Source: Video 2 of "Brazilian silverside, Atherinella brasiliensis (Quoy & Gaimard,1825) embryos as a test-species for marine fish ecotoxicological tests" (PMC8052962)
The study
The authors keep this euryhaline South American coastal fish in aquaria, collect naturally spawned eggs, describe development from one cell to hatching, and test embryos at different salinities and temperatures and with two reference toxicants (zinc and SDS).

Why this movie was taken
It is part of the description of normal development, with no toxicant mentioned. It appears to show one live, untreated embryo inside its transparent chorion in a single transmitted-light view, with no fluorescent marker. The eggs carry long sticky filaments on the chorion and contain yolk and clear, round oil droplets. The caption places the movie around epiboly, when the blastoderm spreads over the yolk; the exact first and last stages are not given. Development was described at 25 ± 1 °C; the temperature, salinity, frame interval and total duration of this recording are not stated, and there is no printed clock or scale bar. Many frames are repeats (about 240 of 900 are distinct).

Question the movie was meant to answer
Does the arrangement of the embryo and the oil droplets inside the chorion change over this period, and if so, how?

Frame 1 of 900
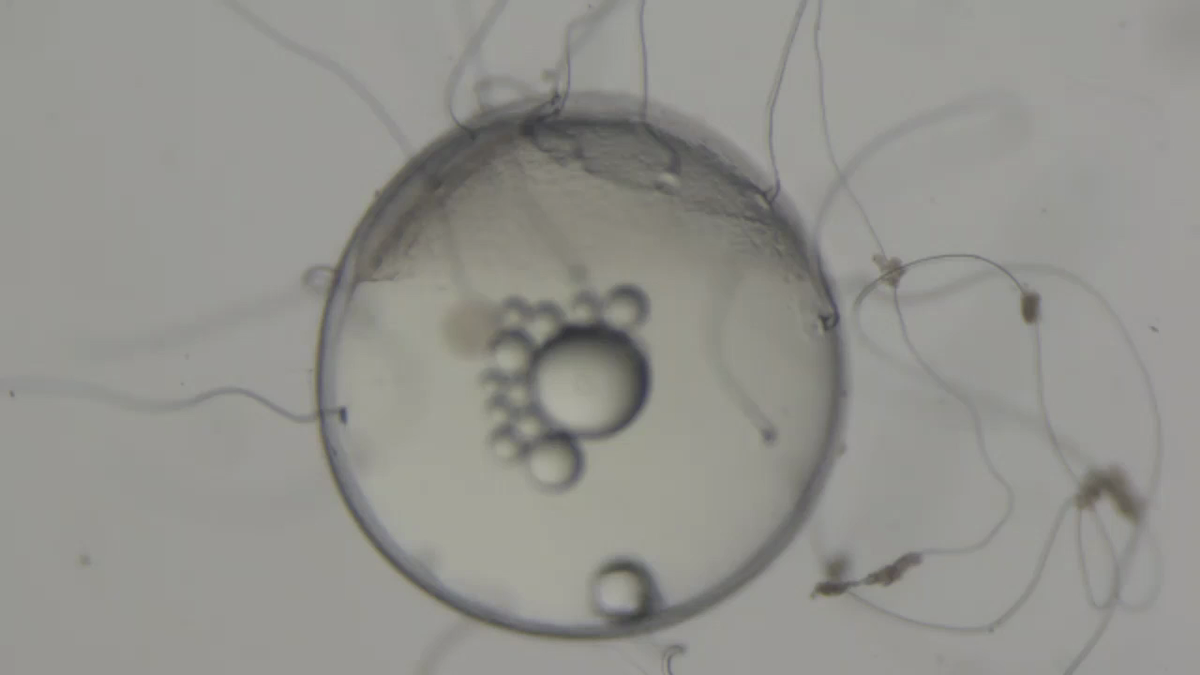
The embryo is a cap of cells, the blastoderm, sitting on one large yolk cell inside a tough, transparent chorion whose sticky filaments would normally anchor the egg to vegetation or other eggs. The yolk and its oil droplets are the food reserve, and the oil also adds buoyancy. In zebrafish and killifish, epiboly draws the blastoderm over the yolk: the yolk syncytial layer pulls the attached enveloping layer toward the vegetal pole with actomyosin and microtubules, while deep cells intercalate and spread beneath it. The movie asks whether the embryo and oil keep their arrangement during this period.

Here the blastoderm is still a grainy cap at the animal pole, with a margin discernible on one flank and most of the yolk apparently bare, so epiboly is probably early. No embryonic axis is evident. The oil is not yet one globule: a dominant droplet is bordered by about a dozen smaller ones, and another lies apart near the vegetal pole. The cluster probably lies near the upward-facing yolk surface, because oil floats, though one view cannot fix its depth. Later changes could therefore come from droplets moving or fusing within the yolk, from cortical contractions, or from the whole embryo turning inside the chorion. The filament attachments provide a reference for telling these apart.

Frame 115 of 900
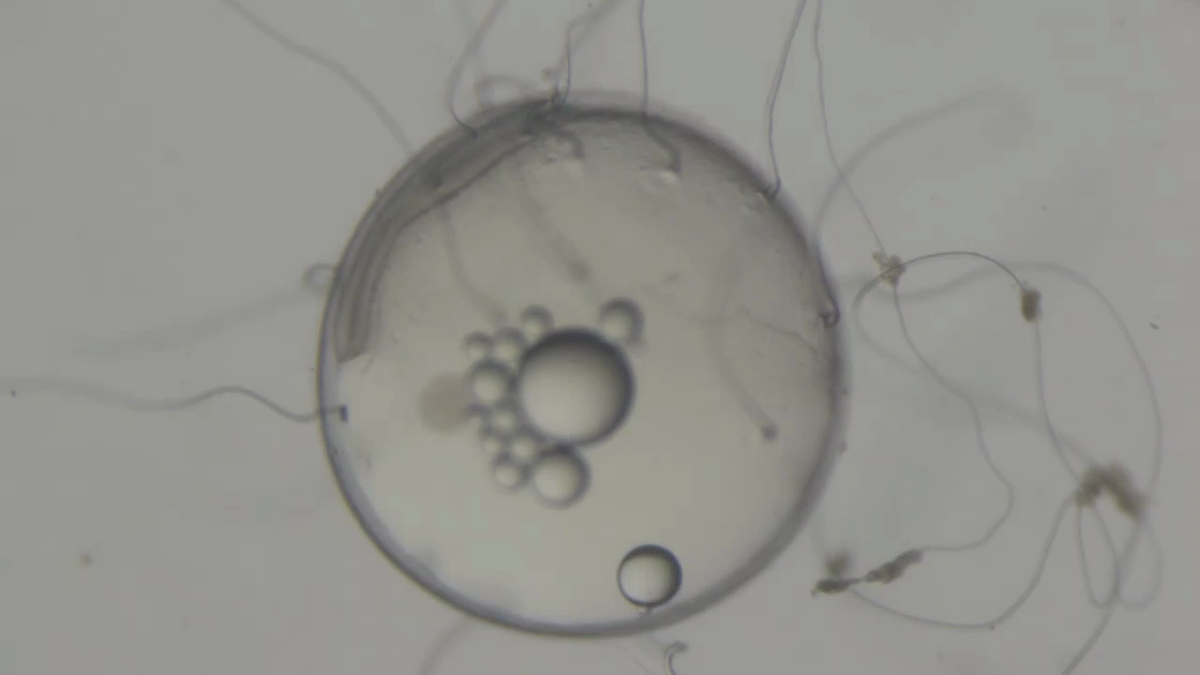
Epiboly is advancing: the blastoderm is spreading toward the vegetal pole. Its free edge crosses the near face of the yolk, becoming fainter as it goes, and the margin on the opposite flank also descends. That flank now shows a distinct, layered crescent. It could be a thickening germ ring or the start of the embryonic shield, where cells converge and internalize in other teleosts, but tilting tissue into profile would look similar.

The filament attachments stay in place, so the chorion has not turned. Within it, the oil cluster gradually pivots around the dominant droplet, and the isolated vegetal droplet moves inward from the outline. Both shifts have the same sense as the crescent's descent, so a slight turn of the whole embryo may account for part of that descent; it would not explain the edge advancing on the other side. Contacts between droplets loosen in places, suggesting some local movement in the yolk as well, but I see no clear fusion.

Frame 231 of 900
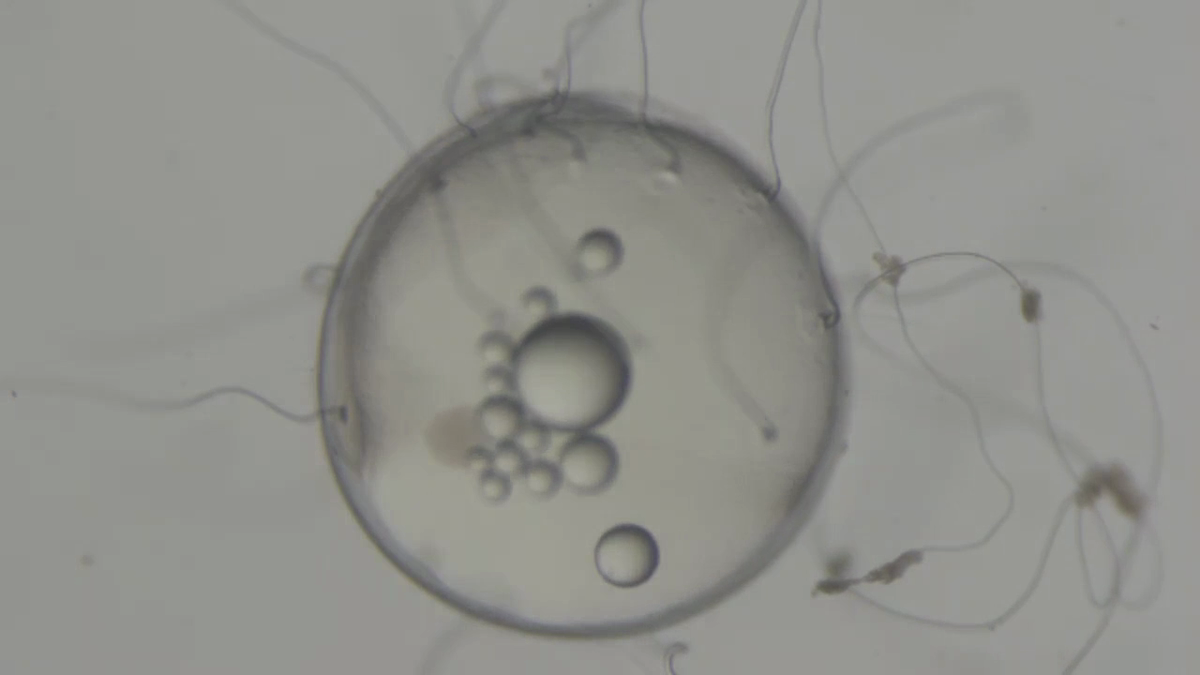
Epiboly carries the blastoderm past the yolk's equator. The margin on the crescent flank descends steadily below the nearby filament attachment, and tissue shading on the opposite flank now reaches a similar or slightly lower level. The crescent loses its sharp layered profile and becomes a softer band, so tissue is either thinning and spreading or rolling out of profile. A shield remains unproven.

The oil moves differently. The dominant droplet drifts slowly toward the crescent flank, then returns abruptly late in the interval, while the margin keeps descending. The small droplets slide around it; one detaches toward the animal pole as the lone vegetal droplet, which had approached the cluster, retreats. This mismatch weakens my earlier suggestion that whole-embryo turning explains the shared shifts. Local yolk flow, perhaps driven by surface contractions like those known in medaka, is probably involved, although some turning may add to it. Droplets meet without clear fusion.

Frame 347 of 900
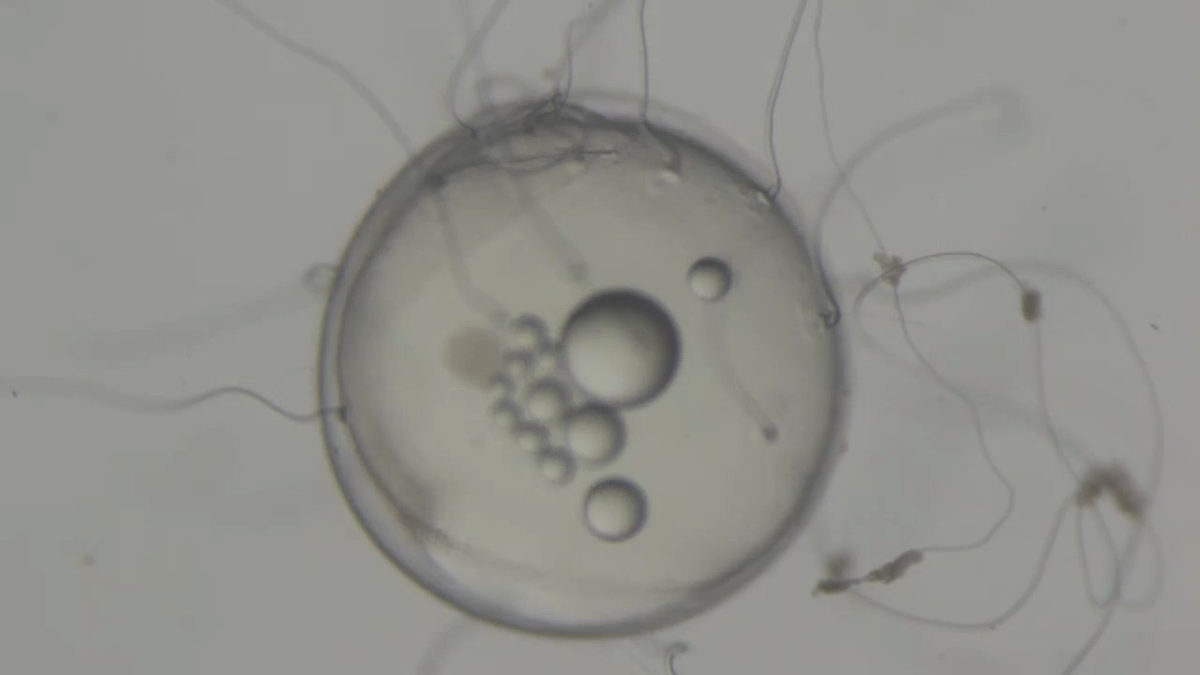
Epiboly is now well advanced, with the blastoderm covering all but a shrinking cap of yolk around the vegetal pole. Its margin descends steadily on both flanks, slightly lower opposite the crescent, and the faint rim joining them across the near face reaches the lower yolk. Descent on both sides points to spreading tissue rather than turning alone. Late in the interval a folded contour comes into view at the animal pole, continuous with the band of tissue along the crescent flank, which ends in a dark wedge at the margin. This is probably the forming body axis, anterior end at the animal pole and younger posterior end at the margin, and it favours reading the earlier crescent as a shield or early axis in profile.

The oil moves in steps against this steady advance. The droplet near the animal pole slides away from the crescent flank, while the vegetal droplet moves toward the cluster with brief reversals. Late on, the dominant droplet shifts abruptly away from the crescent flank and the small ones repack beside it. The filament attachments stay fixed, so the chorion is not turning. Intermittent contraction of the yolk surface or blastoderm, stirring the yolk, is a plausible cause, though no contraction wave is resolved. I see no clear fusion.

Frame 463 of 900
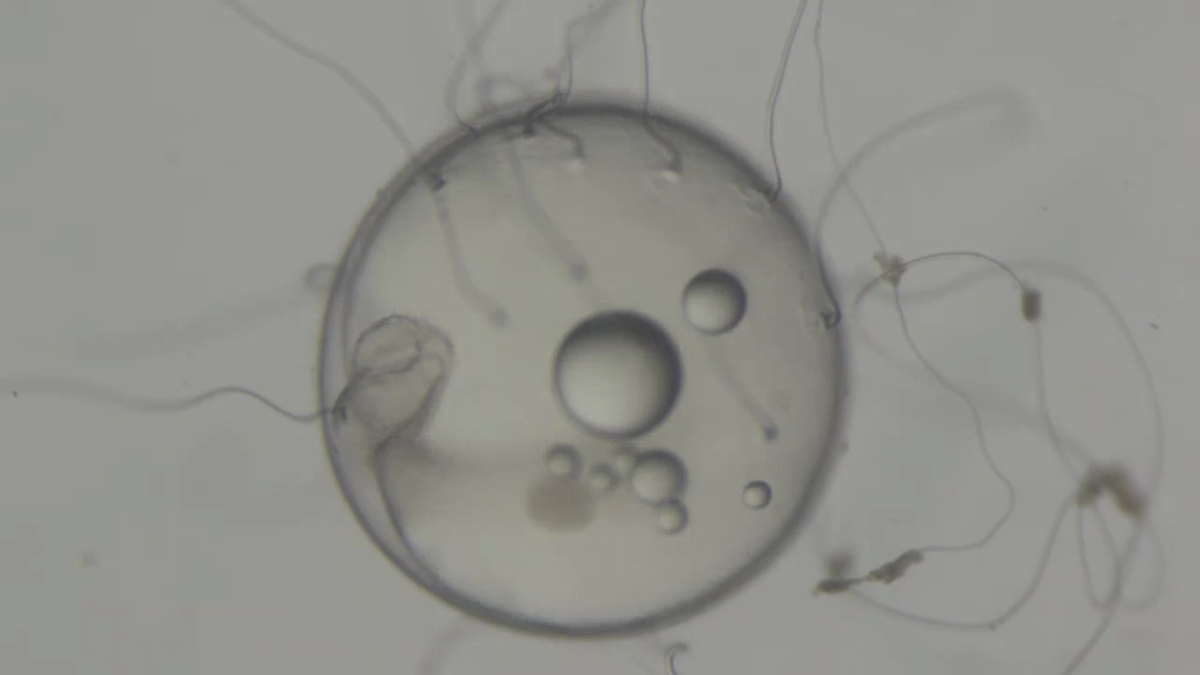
The embryo closes epiboly, shows a recognisable body axis, and begins turning inside its stationary chorion. The two flank margins keep converging and the vegetal rim slips onto the yolk's lower outline and disappears before the turn is large, so epiboly has probably finished. A head with rounded, paired outlines, probably optic vesicles, then swings from the former animal pole to the filament attachment on the crescent flank. A band of trunk tissue lies behind it, and the wedge that marked the margin rolls out of profile to become the blurred far end of that band.

Outlying droplets circle in the same sense as the head, while the dominant one stays near the middle, as expected if buoyancy holds it uppermost and the embryo spins roughly around the vertical. Oil is also coalescing, both with the dominant droplet and within the cluster. The former animal-pole droplet, then a larger one, touch the dominant droplet and vanish as it enlarges; between these events a medium droplet in the small cluster is caught elongated as a neighbour merges with it, then rounds up, and it takes in another later. About a dozen satellites become seven. Yolk-surface contractions or shifting weight could drive the turn; neither is resolved.

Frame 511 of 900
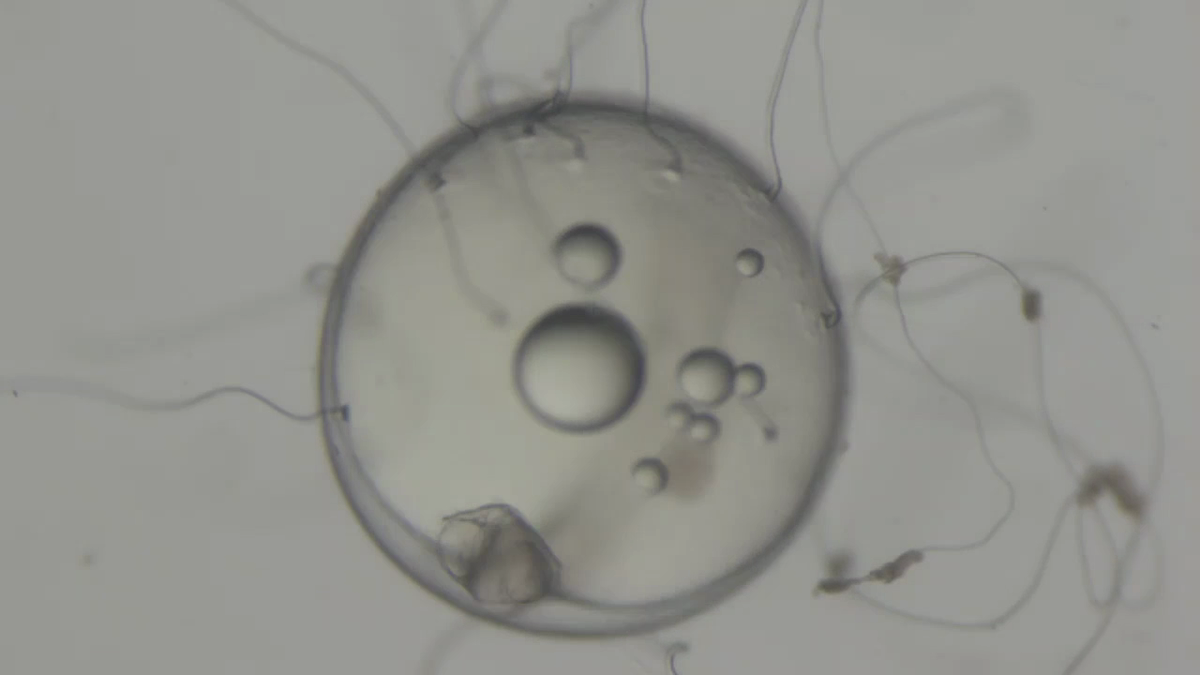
The whole embryo keeps turning inside its stationary chorion, and the turn is now close to rigid. The head swings about 60 degrees further along the chorion, away from its filament attachment. The second-largest droplet, the lone small one and the small cluster all travel through similar angles in the same sense, while the dominant droplet stays near the pivot. Yolk and embryo are therefore moving as one body in the perivitelline fluid, which supports spin about a near-vertical axis. The turn is brisk, slows midway, then quickens, so the drive is probably intermittent. Yolk-surface contractions remain plausible, but no contraction or body twitch is resolved.

The head also rolls or tilts, exposing a clear rounded lobe, probably an optic vesicle, beside denser tissue likely to be brain. The blurred trunk band follows it, out of focus and so probably on the yolk's far side. A brownish, rounded patch overlaps this band but has sat beside the oil since before an axis was recognisable, so it is probably a yolk inclusion or a deep droplet, not part of the body. The same droplets persist, so coalescence has paused.

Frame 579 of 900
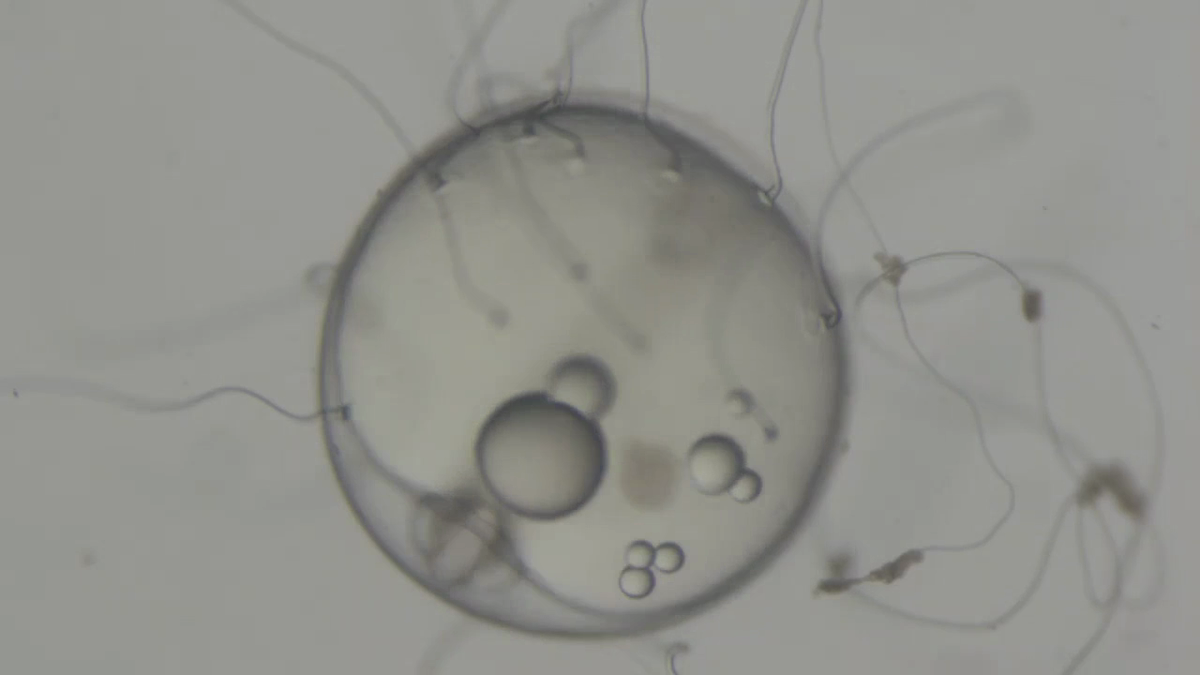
The turn slows to a halt and then reverses, as the embryo rocks inside its stationary chorion while the oil follows a different path. The head first continues along the chorion, pauses, then swings back past its starting position. Around the head the yolk surface draws away from the chorion, leaving a broad perivitelline crescent. The dominant droplet leaves the pivot and moves toward the head, quickly at first, while the three smallest droplets gather and keep moving the same way. Rolling about a more horizontal axis, combined with oil sliding through fluid yolk, could produce this mismatch. Intermittent surface contraction may drive it; the receding yolk edge would fit, but tilt would widen the crescent too.

The head also rolls into blurred profile, lying between the retreating yolk contour and the chorion. A second tissue shadow develops on the opposite side, where the far end of the trunk might lie. The brownish patch shifts only a little and ends near where it began, while the head reverses over a much longer arc, which fits an object in the yolk. The second-largest droplet overlaps the dominant one, but both persist: contact or stacking, without coalescence.

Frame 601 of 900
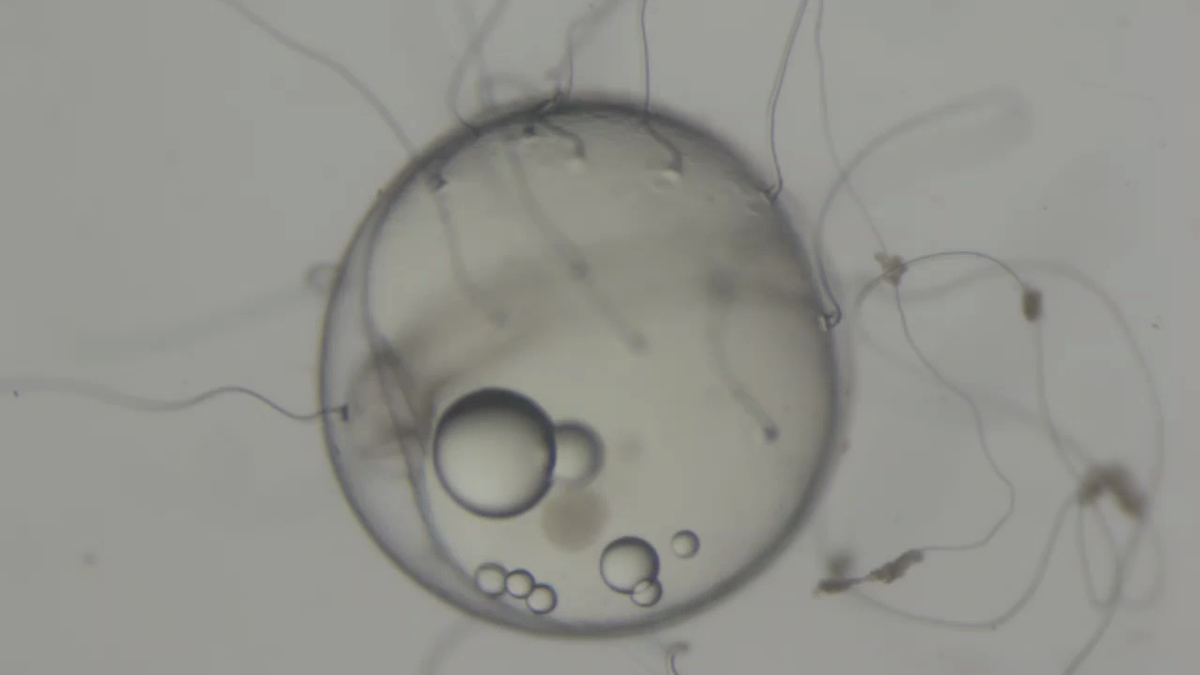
The embryo and yolk again turn together inside the stationary chorion, now in the sense opposite to the first long turn. The head swings roughly 45 degrees along the flank until it lies beside a filament attachment, and the outlying droplets travel through similar angles in the same sense. The pace is uneven but the turn does not stop, so an intermittent drive is possible without being shown, and no contraction is resolved.

The embryo also rolls or tilts, so its head narrows into profile. A long, blurred trunk band now emerges behind it, crossing the yolk to the tissue shadow on the opposite side. That shadow is therefore probably posterior trunk. The brownish patch lies off this axis and travels with the oil, which keeps it apart from the body. The blurred trunk and sharper droplets suggest that the body lies deeper while buoyant oil stays uppermost.

Inside the yolk, the second-largest droplet slides around the dominant one and the three smallest open from a triangle into a row. All remain separate, so the oil rearranges without coalescing.

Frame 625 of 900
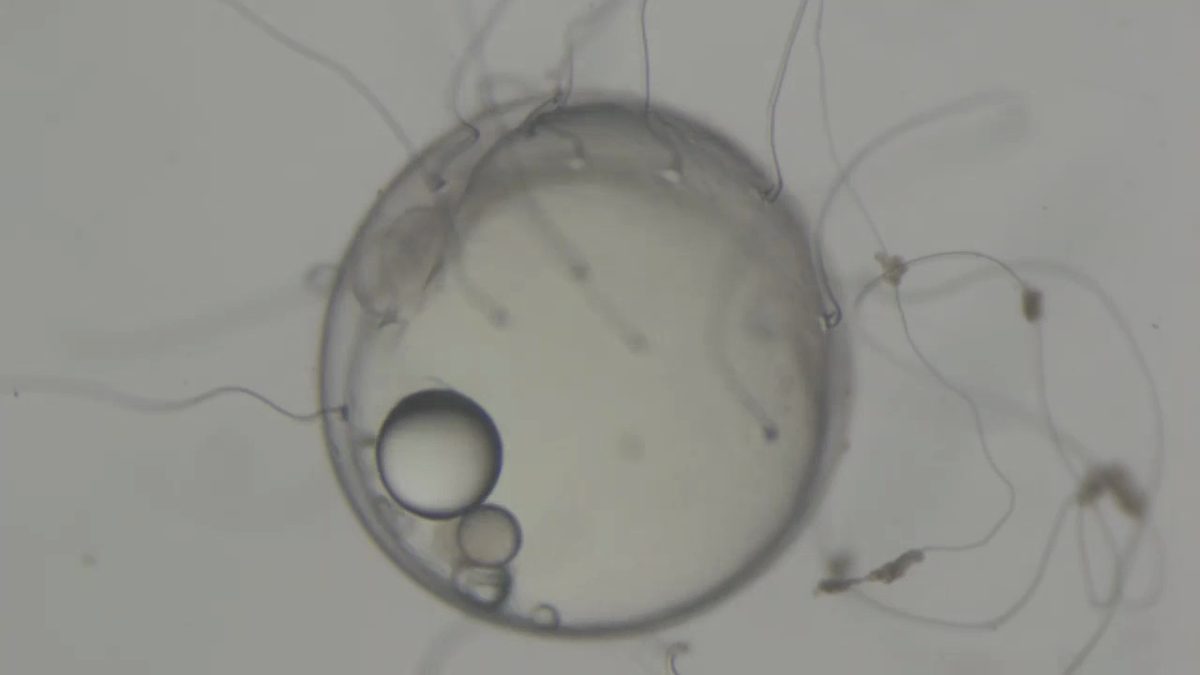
The embryo keeps turning with its yolk inside the stationary chorion, and it is now also rolling strongly. The head leaves its filament attachment and swings about 40 degrees along the chorion. The trunk moves off the yolk's broad face and ends as a thin arc along the rim. This brings the axis close to profile: a head with an oval lobe, probably an optic vesicle, leads into a continuous body curving over the yolk. Motion is modest at first and then quickens, so intermittent surface contraction still fits, though none is resolved.

The oil travels in the same sense. The second-largest droplet slides around the dominant one, the others line up behind it, and the row of three reaches the yolk edge, where refraction prevents counting. The larger droplets remain separate. With the oil gathered against one flank, buoyancy alone cannot be setting its position, which weakens my earlier view that it stays uppermost. The round patch still accompanies the oil, so it may be an out-of-focus droplet.

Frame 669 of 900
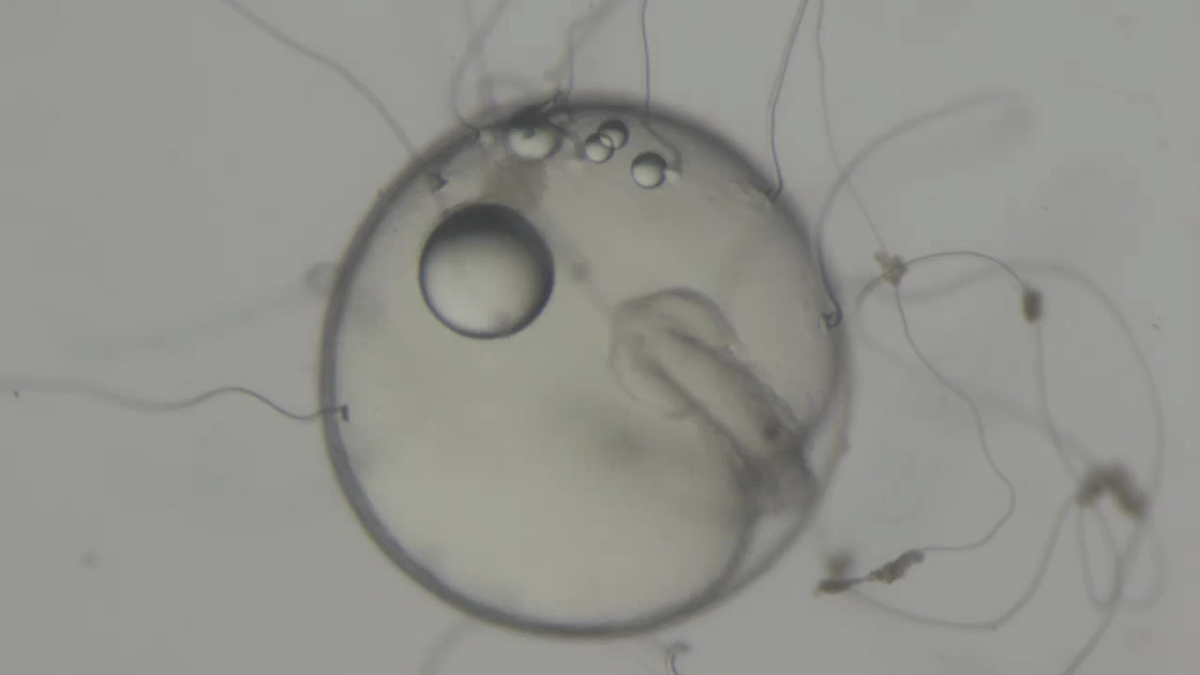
The embryo rolls its dorsal side into view as it turns with its yolk inside the stationary chorion. The head rises off the rim and crosses the near face of the yolk, and one lobe becomes two beside a narrow central band. These are probably optic vesicles flanking the brain, which makes the earlier eye identification much firmer. The trunk follows, then bends over the opposite rim. A blurred shadow could be its posterior part on the far side, but no somites or tail are resolved.

The oil swings the same way: small droplets lead around the rim, and the dominant one lags, pauses, then jumps as the head advances. Turning and sliding through yolk both contribute. Coalescence also resumes. The second-largest droplet slides against the dominant one at the yolk edge and is gone after the jump, while the dominant droplet is about 5% wider from then on. That gain is roughly what the lost droplet's volume would add, so fusion is much more likely than hiding. The yolk edge is indented where the trunk crosses, from either the body or surface contraction; neither is established as the motor.

The brownish patch passes behind the dominant droplet and emerges irregular and rimless, making my out-of-focus-droplet reading doubtful.

